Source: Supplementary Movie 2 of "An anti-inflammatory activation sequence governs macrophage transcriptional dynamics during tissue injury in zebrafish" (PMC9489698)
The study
The authors use the antibiotic neomycin to ablate the sensory hair cells of lateral-line neuromasts, small sense organs on the surface of 5-day-old zebrafish larvae, and study macrophages during injury and regeneration with live imaging and single-cell RNA sequencing.

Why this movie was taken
It is part of the basic description of macrophages around a neuromast during hair cell ablation. Macrophages are blue (mpeg:GFP); hair cells are red to yellow-white (myo6b:lck-mScarletI, a membrane-targeted marker). Single panel, live anaesthetised larva in agarose, spinning disk confocal, maximum projection of a 30 µm z-stack. According to the methods, 300 µM neomycin was added on top of the agarose and recording began 10 min later. The printed clock (h:min:s) runs from 00:00:00 to 02:00:00. The legend says one image per minute, but 241 frames over 2 h suggests about 30 s. Scale bar length is not stated.

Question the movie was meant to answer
What do the hair cells and nearby macrophages do during neomycin exposure, and do they interact, when and how?

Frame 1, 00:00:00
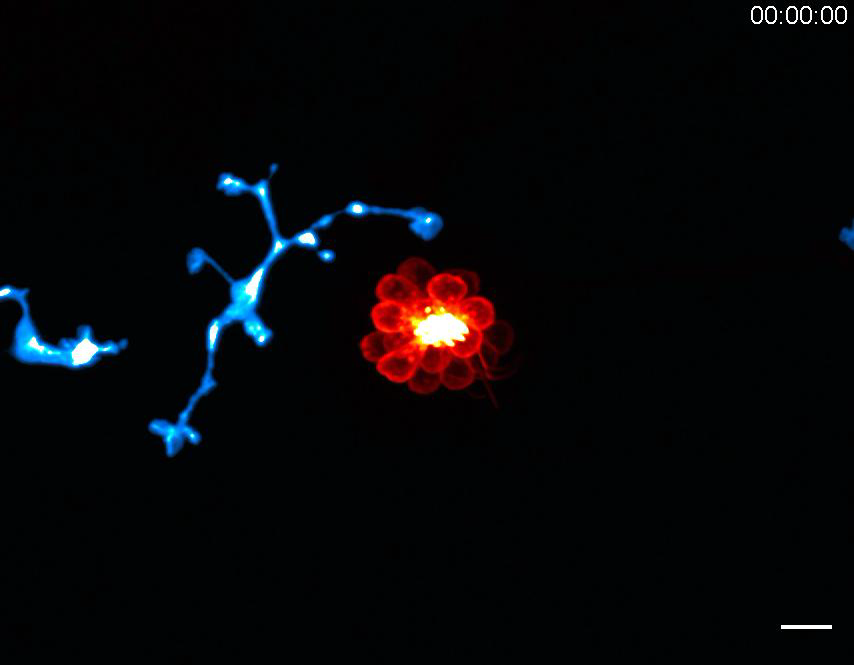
A neuromast detects water movement through a rosette of hair cells, whose narrowed tops meet at the centre and carry the mechanosensory bundles. Unlabelled support cells surround them and, in other work, supply replacements after damage. The lck-mScarletI membrane marker outlines about a dozen or more rounded hair cell bodies and is most intense where the apices and membrane-rich bundles crowd together; the faint filaments trailing to one side are probably kinocilia. Neomycin is known to enter hair cells largely through their mechanotransduction channels, then disturb mitochondria and calcium and kill them. The movie tests whether nearby macrophages, which patrol tissue and engulf dying cells, respond, and whether they come before or after visible damage.

About ten minutes after the drug was added, the hair cells still look whole: their outlines are smooth and the rosette is closed, with no obvious fragments. Early internal stress would not show with this marker, and the drug may still be diffusing through the agarose. The nearest mpeg:GFP macrophage is strongly branched, with swollen process tips, a shape consistent with probing its surroundings. One long arm ends close to the rosette, but a gap remains, so no contact is visible. A second, more compact macrophage lies farther away, and a third barely enters the field. One frame cannot tell whether that arm is responding to injury or was already there.

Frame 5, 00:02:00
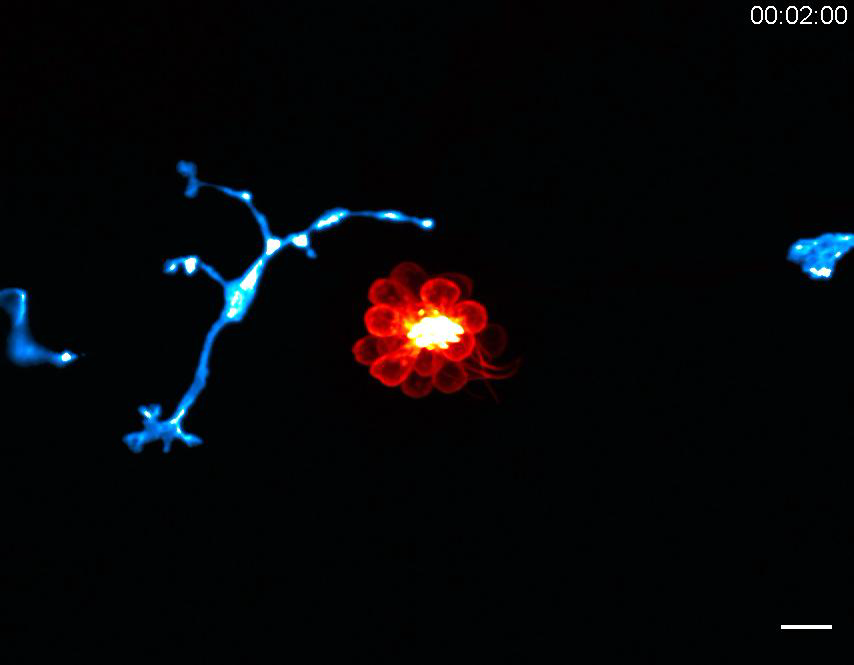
The macrophages are already moving while the hair cells still look whole, but only one clearly comes nearer. The macrophage on the far side of the neuromast advances into view with a broad, lobed front, covering about one scale-bar length in two minutes, more than the slight drift of the tissue explains. Actin-driven protrusion probably powers this. Its heading is toward the rosette, yet a wide gap remains, and routine patrol could look the same.

The branched macrophage keeps its body in place and remodels its arms. It withdraws a short process beside the body within the first minute, lengthens branches facing away from the neuromast, and spreads its far foot into several lobes. The arm near the rosette loses its swollen tip without getting closer, so this looks like undirected sampling. The compact macrophage pulls back its near end.

Hair cell outlines stay smooth, and the kinocilia only shift position. Any attracting signal would therefore have to precede damage this membrane marker can show.

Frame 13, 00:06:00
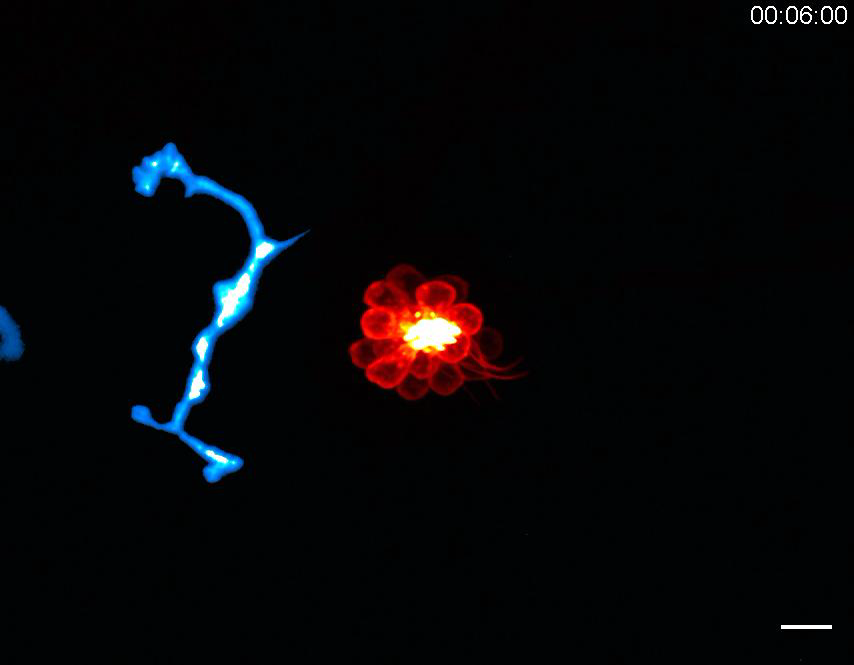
The macrophages pull back from a neuromast that still looks intact, so nothing yet points to recruitment. The branched macrophage draws in the arm nearest the rosette. Most of its length goes by about 03:30, and only a thin spike, probably a retraction remnant, is left by 06:00. A short process on the opposite side also collapses, so the retraction is not simply repulsion from the hair cells. Meanwhile the arm curving away thickens and broadens at its tip, and the far foot trades its lobes for a new branch on the neuromast side, still well short of it. Cytoplasm is probably moving from withdrawn branches into the remaining ones, with actin growth at some tips and contraction at others.

The far-side macrophage withdraws from view by 03:30, briefly showing an edge again near 05:30, so its earlier approach was a passing excursion. The compact macrophage also recedes.

Hair cell membranes stay smooth and the rosette closed, which fits continued patrol before overt damage.

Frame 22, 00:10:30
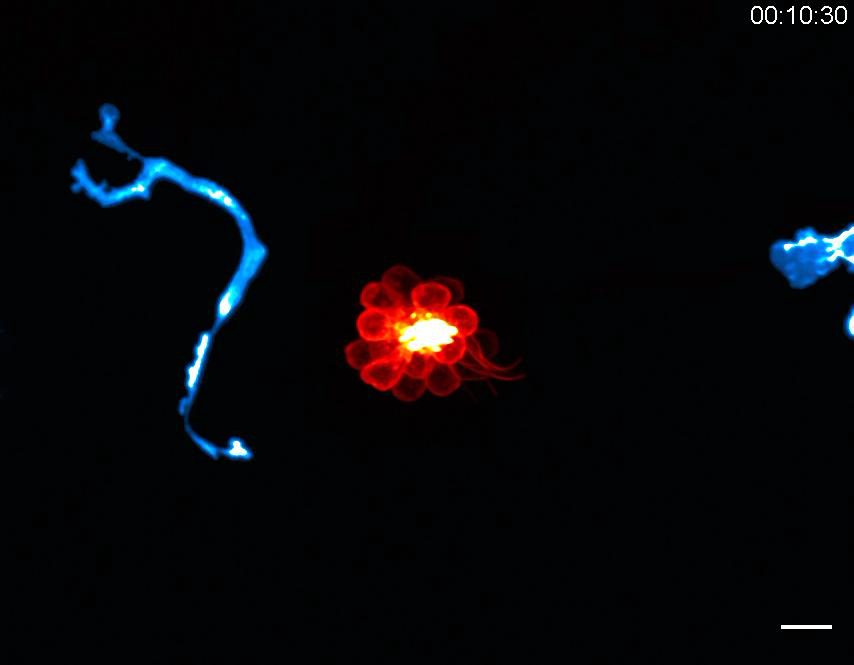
The nearest macrophage is shifting its mass away from the neuromast while another returns on the far side, so the macrophages still show no common response. In the branched cell, the spike facing the hair cells thickens and lengthens slightly until about 07:30, then is gone by 09:00. It was therefore still a working probe, not just the retraction remnant I suggested. The short branch at the cell's far foot collapses too, the stalk there thins and beads, and the opposite arm advances away from the rosette and forks. Cytoplasm is probably draining toward that arm, making it the new front, with the foot left as a tethered rear.

The far-side macrophage reappears by 09:00 and spreads a broad, sheet-like front more than a scale-bar length inward by 10:30. This second approach makes "passing excursion" less certain, but the gap is still wide.

Hair cell membranes remain smooth and the rosette closed, so neither movement can be tied to visible damage.

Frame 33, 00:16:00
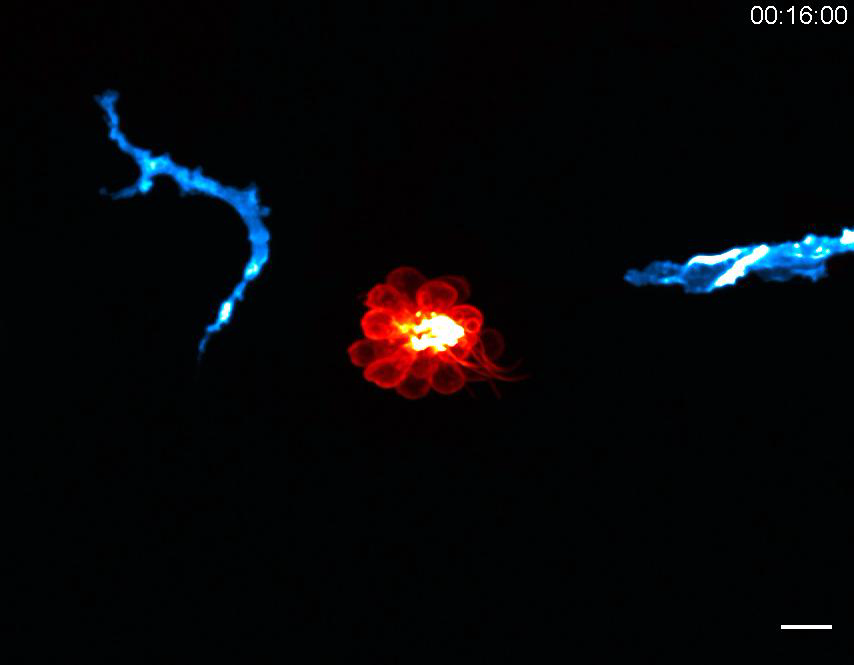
The far-side macrophage now makes a sustained advance toward the neuromast, while the branched one shortens. The far-side cell's front gains more than three scale-bar lengths by about 15:00, narrowing from a sheet into a slender column as more of the cell follows it in. Its tip then thins and pulls back about half a bar by 16:00, although the cell behind it thickens. Contraction is probably packing cytoplasm forward while the tip resets. Such directed movement weakens my "passing excursion" reading, but no contact is visible, so attraction remains a guess.

The branched cell loses its curved far foot between 11:30 and 12:30, as expected if a tethered rear let go. Its opposite fork then narrows rather than leading the cell off, so "new front" was premature.

Hair cell bodies remain whole and the rosette closed. A small ring at one cell near the centre and patchier apical signal could be early membrane disturbance, or only a slight tilt.

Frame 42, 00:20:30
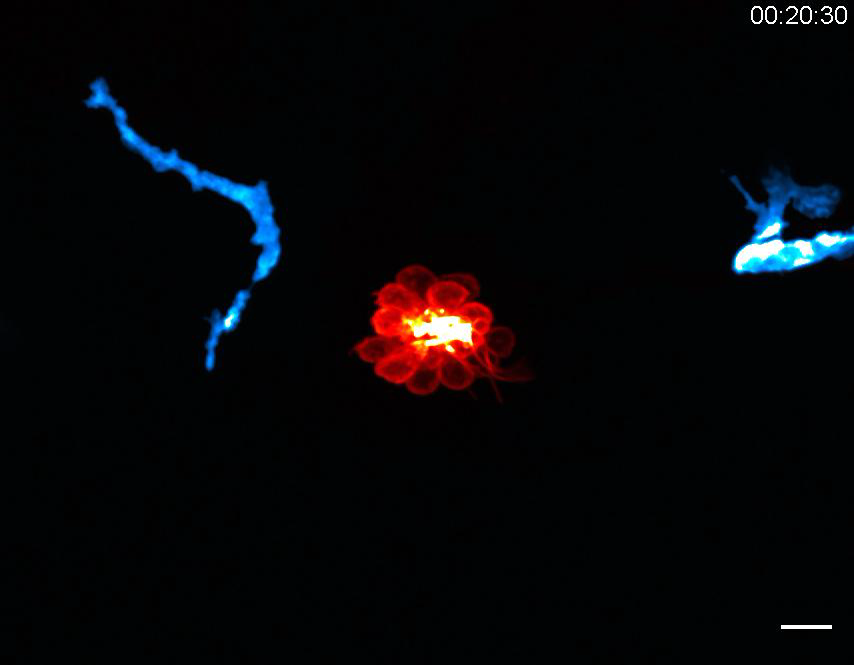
The far-side macrophage abandons its advance before reaching the neuromast, so the pullback I called a tip "reset" was the start of a retreat. Its thin leading sheet is almost gone by 18:00, and its front becomes a blunt, GFP-dense mass that has withdrawn about two scale-bar lengths by 20:30. From about 17:30 it also grows a side arm, which forks and fans into thin lobes off the approach path. Contraction is probably collapsing the old front while actin polymerization builds the new one, a repolarization typical of searching cells. This weakens the case for steady attraction, though a weak or changing signal remains possible.

The branched macrophage absorbs its side prong by 17:30. Its arm near the rosette swells at the tip and then sprouts a short twig, with no contact.

Hair cell bodies remain enclosed by membrane, but their apical side is changing. A bright strand pulls out from the apical cluster at 17:00-19:00, the sharp ends of the trailing kinocilia blur into a faint haze by about 20:00, and a fine filament projects from an outer cell. A shift of the neuromast could rearrange outlines but would not easily create these structures, so this is probably early damage at the surface where neomycin enters.

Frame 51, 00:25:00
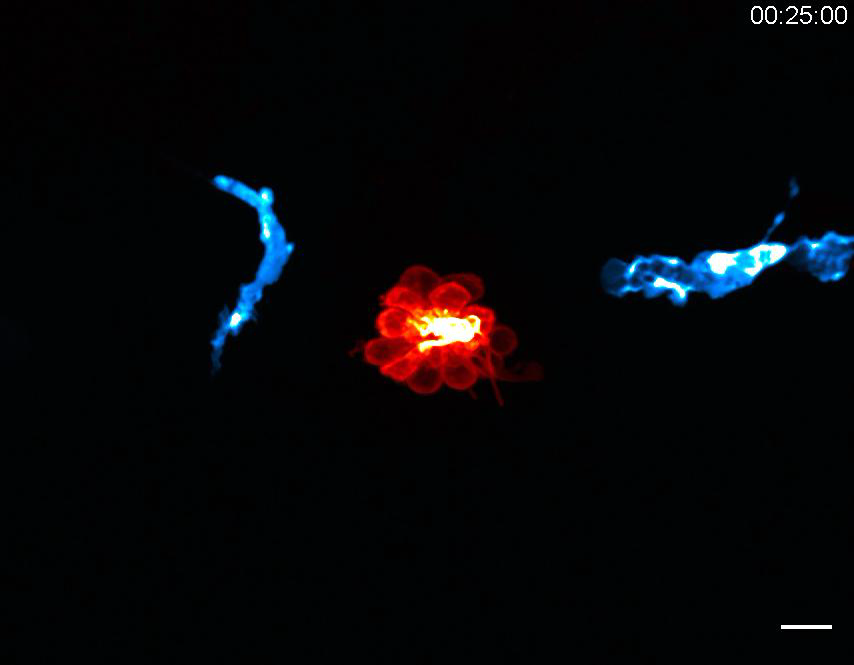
The far-side macrophage turns back toward the neuromast and now moves as a whole cell, so my "abandons its advance" was premature. Its blunt front sends out a thin spike at 22:00, then a rounded, GFP-poor lobe by 23:00, when its rear also comes into view. By 25:00 the front has gained about two and a half scale-bar lengths. The side arm shrinks to a beaded strand as a GFP-dense mass at its base joins the body, so cytoplasm is probably being recycled into the winning front. Dark compartments in the body may be vacuoles or folds in thin cytoplasm; no hair cell marker is seen inside. Behind it, another GFP-positive body arrives and meets its rear, probably a second macrophage.

The branched macrophage retracts its outer arm by about three scale-bar lengths, mostly after 23:00, but hardly nears the rosette.

Hair cell bodies stay whole while damage to their apical surface grows. The kinocilia's ends gather into a dim swelling from about 21:30, with local marker signal almost doubled by 22:30, and by 23:30 a bright membrane ring bulges from the apical cluster, probably a bleb. The renewed approach therefore comes before any cell body breaks but alongside visible surface injury. That revives the attraction idea, but a gap remains and patrol could still explain it.

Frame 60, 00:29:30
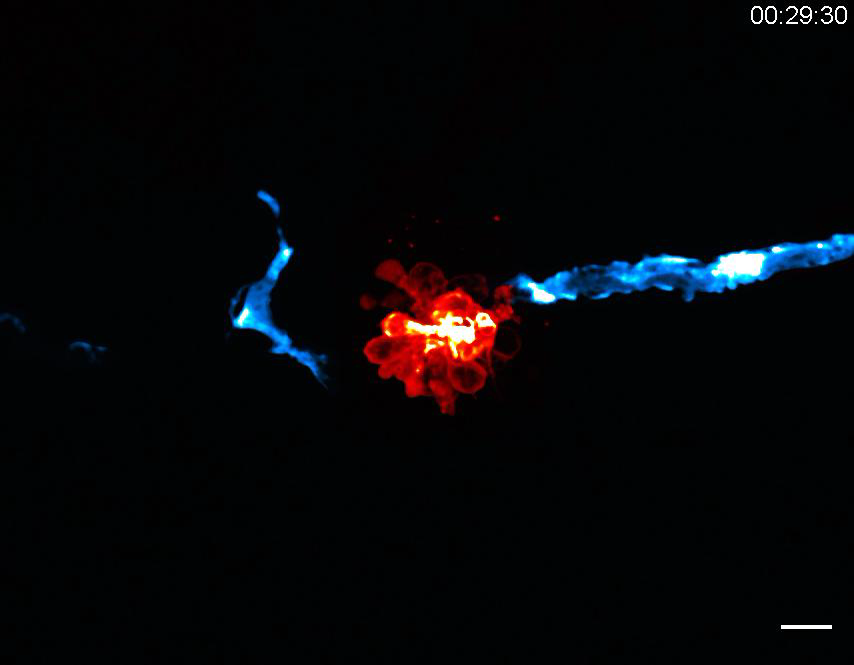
Hair cells now start to break apart, and a macrophage reaches the first dying cell within about a minute. By 26:00 the hair cell membrane on the side facing the far-side macrophage has become lumpy fragments while its front is still over half a scale-bar length away, so touch did not trigger this visible damage. The front meets the debris around 27:00, slips back by 28:00 and overlaps it again at 29:00. This looks like repeated probing; no fragment is clearly inside the cell, and overlap in a projection does not prove contact.

By 29:00 other hair cells bulge and shed blebs on two more sides, and specks of membrane scatter outside the rosette, as neomycin toxicity spreads unevenly among cells.

The branched macrophage repolarizes: a stub present by 26:00 grows into an arm ending within about a scale-bar length of the hair cells, while its older lower process retracts and its outer arm thins. Two macrophages converging favours attraction, probably by signals from dying cells, though the far-side approach began before visible fragmentation.

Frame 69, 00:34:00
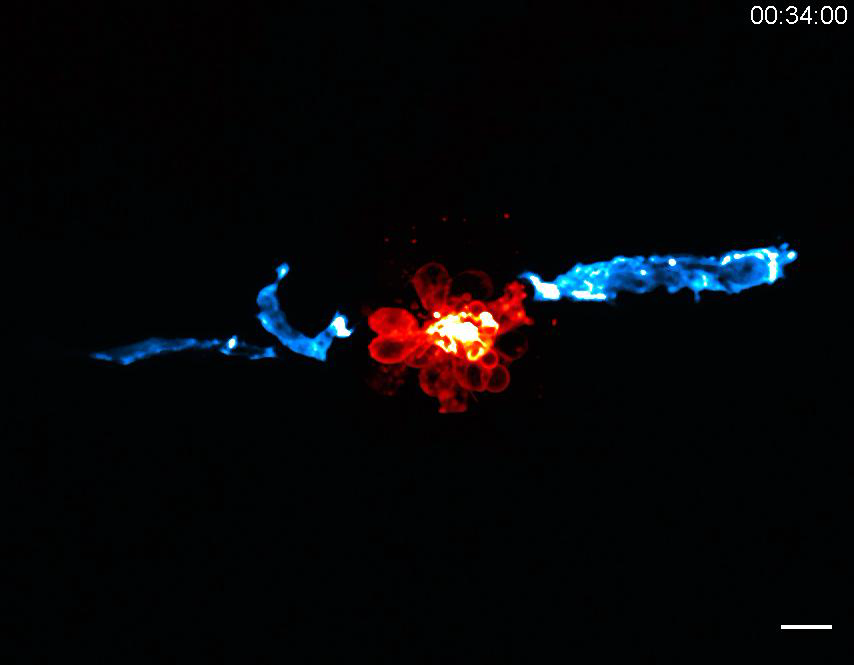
Hair cell death spreads, and three macrophages now converge on the neuromast. The hair cell at the upper edge, on the branched macrophage's side, fades to specks by about 32:00. A lower neighbour turns granular and is only dim debris by 34:00. No GFP overlaps either one, so they probably disintegrated without being engulfed. Surviving cells look rounder, with small membrane rings among them, consistent with swelling and blebbing.

The branched macrophage commits more clearly to the injured side. Its outer arm shortens, while a side branch from its lower arm turns toward the hair cells and ends in a GFP-dense tip about a third of a scale-bar length away. Behind it, another macrophage, probably the compact one, advances its front roughly three scale-bar lengths.

The far-side macrophage slips back at 31:00, returns by 32:00, then holds its front at the lumpy debris while its rear draws in. That suggests contraction behind an anchored front, but no ingested fragment is visible. Convergence during death strengthens the case for dying-cell signals.

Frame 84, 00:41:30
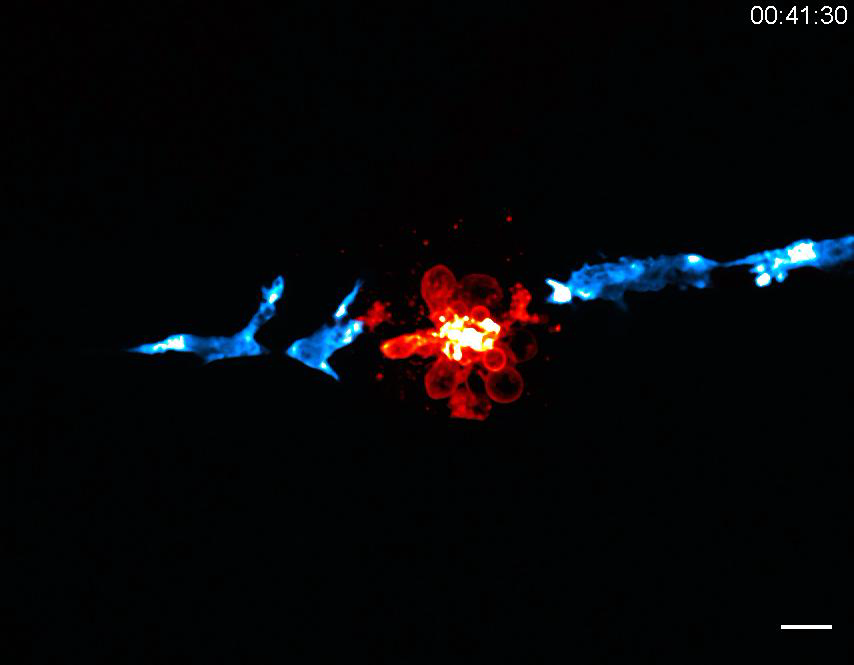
The macrophages move from probing to attempted phagocytosis, though neither clearly keeps its meal. The branched macrophage extends a faint process toward a hair cell that is still rounded at 35:00. By 36:30 that cell has broken into granules. Contact could have come first, but others fragmented without a macrophage, so neomycin remains the likelier killer. The macrophage then cups the debris and by 39:00 forms a GFP-dense ring around a pocket containing some hair cell marker, as an actin-driven phagocytic cup would. It reaches the neighbouring hair cell at 40:00, but by 41:30 the ring is gone and debris lies outside its tip, suggesting incomplete or failed uptake. That neighbour shrinks and deforms.

The far-side macrophage loops thin processes around its debris at 36:30, touches it at 38:00, then withdraws, leaving a GFP-positive speck there, probably a torn-off tip. Behind it, a thinning neck supports the second macrophage I proposed. Another hair cell balloons into a clear, membrane-bound sphere, probably osmotic swelling or a large bleb.

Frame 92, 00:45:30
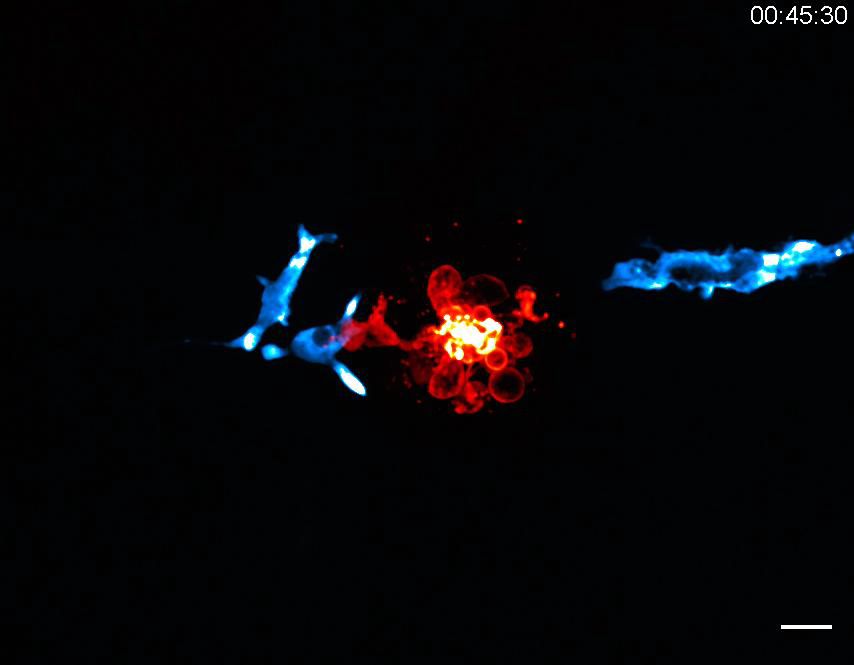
The nearest macrophage now seizes a dying hair cell and begins to take it in, the strongest sign of phagocytosis so far. From 42:00 its tip holds a spot where hair cell marker overlaps GFP. It keeps this spot while its body rounds up and sends out a dense upper arm, so my "failed uptake" reading was too strong. By 44:00 its front meets the elongated hair cell. Within the next minute that cell stretches into a wedge joined to the macrophage, trailing a thin tether to the rosette. By 45:30 hair cell membrane overlaps the macrophage beside a GFP-poor round compartment, probably a forming phagosome. Adhesion and actomyosin pulling probably drag the weakened cell out, though collapse may contribute; uptake is not complete.

The macrophage behind it extends a forked arm that runs off to one side of the neuromast rather than into it, reaching no hair cell. The far-side macrophage touches debris at 42:00, nears it again at 44:00, then retreats without visible cargo; gaps from its follower confirm two cells.

Below the seized cell, another hair cell dims to granules without macrophage contact, while the ballooned one persists.

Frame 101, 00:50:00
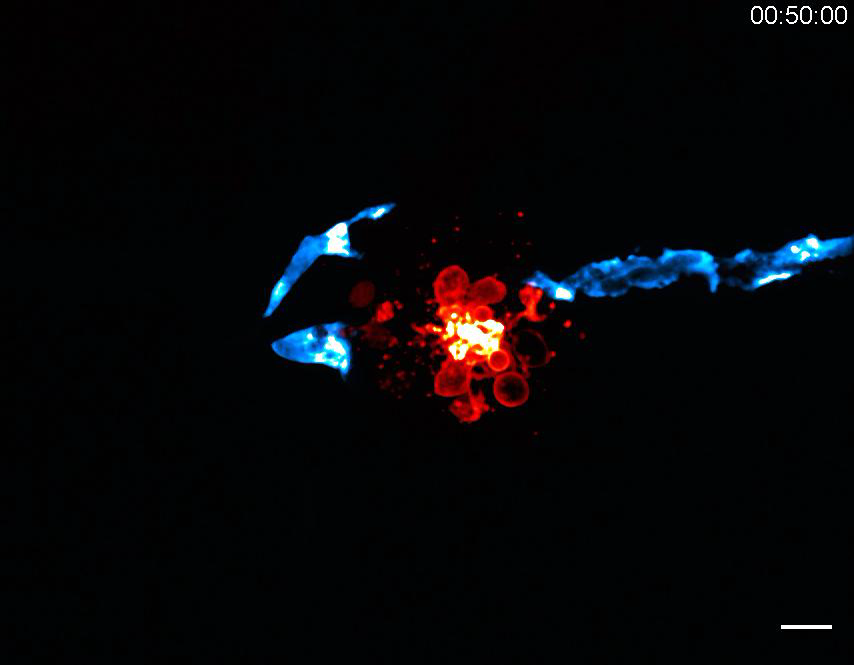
The nearest macrophage loses most of the hair cell it had seized, so uptake is partial at best. The dying cell's tether to the rosette is already gone at 46:00. By 47:00 the macrophage's upper arm thins, and a compact oval carrying hair cell marker appears where its tip was. By 48:00 the arm has withdrawn, leaving the oval without GFP, perhaps released cargo or a fragment the bright arm had hidden. The rest of the seized cell crumbles outside as the macrophage contracts into a wedge. Small marker spots overlap its front, possibly bites, but the GFP-poor compartment never visibly fills with marker and is indistinct by 50:00, so "forming phagosome" was premature.

Its companion detaches and reaches along the upper side. The far-side macrophage gains about 1.5 scale-bar lengths and meets the debris again by about 49:00.

One hair cell swells into a dim sphere while an upper ballooned one abruptly shrinks near 49:00, probably membrane failure, without macrophage contact.

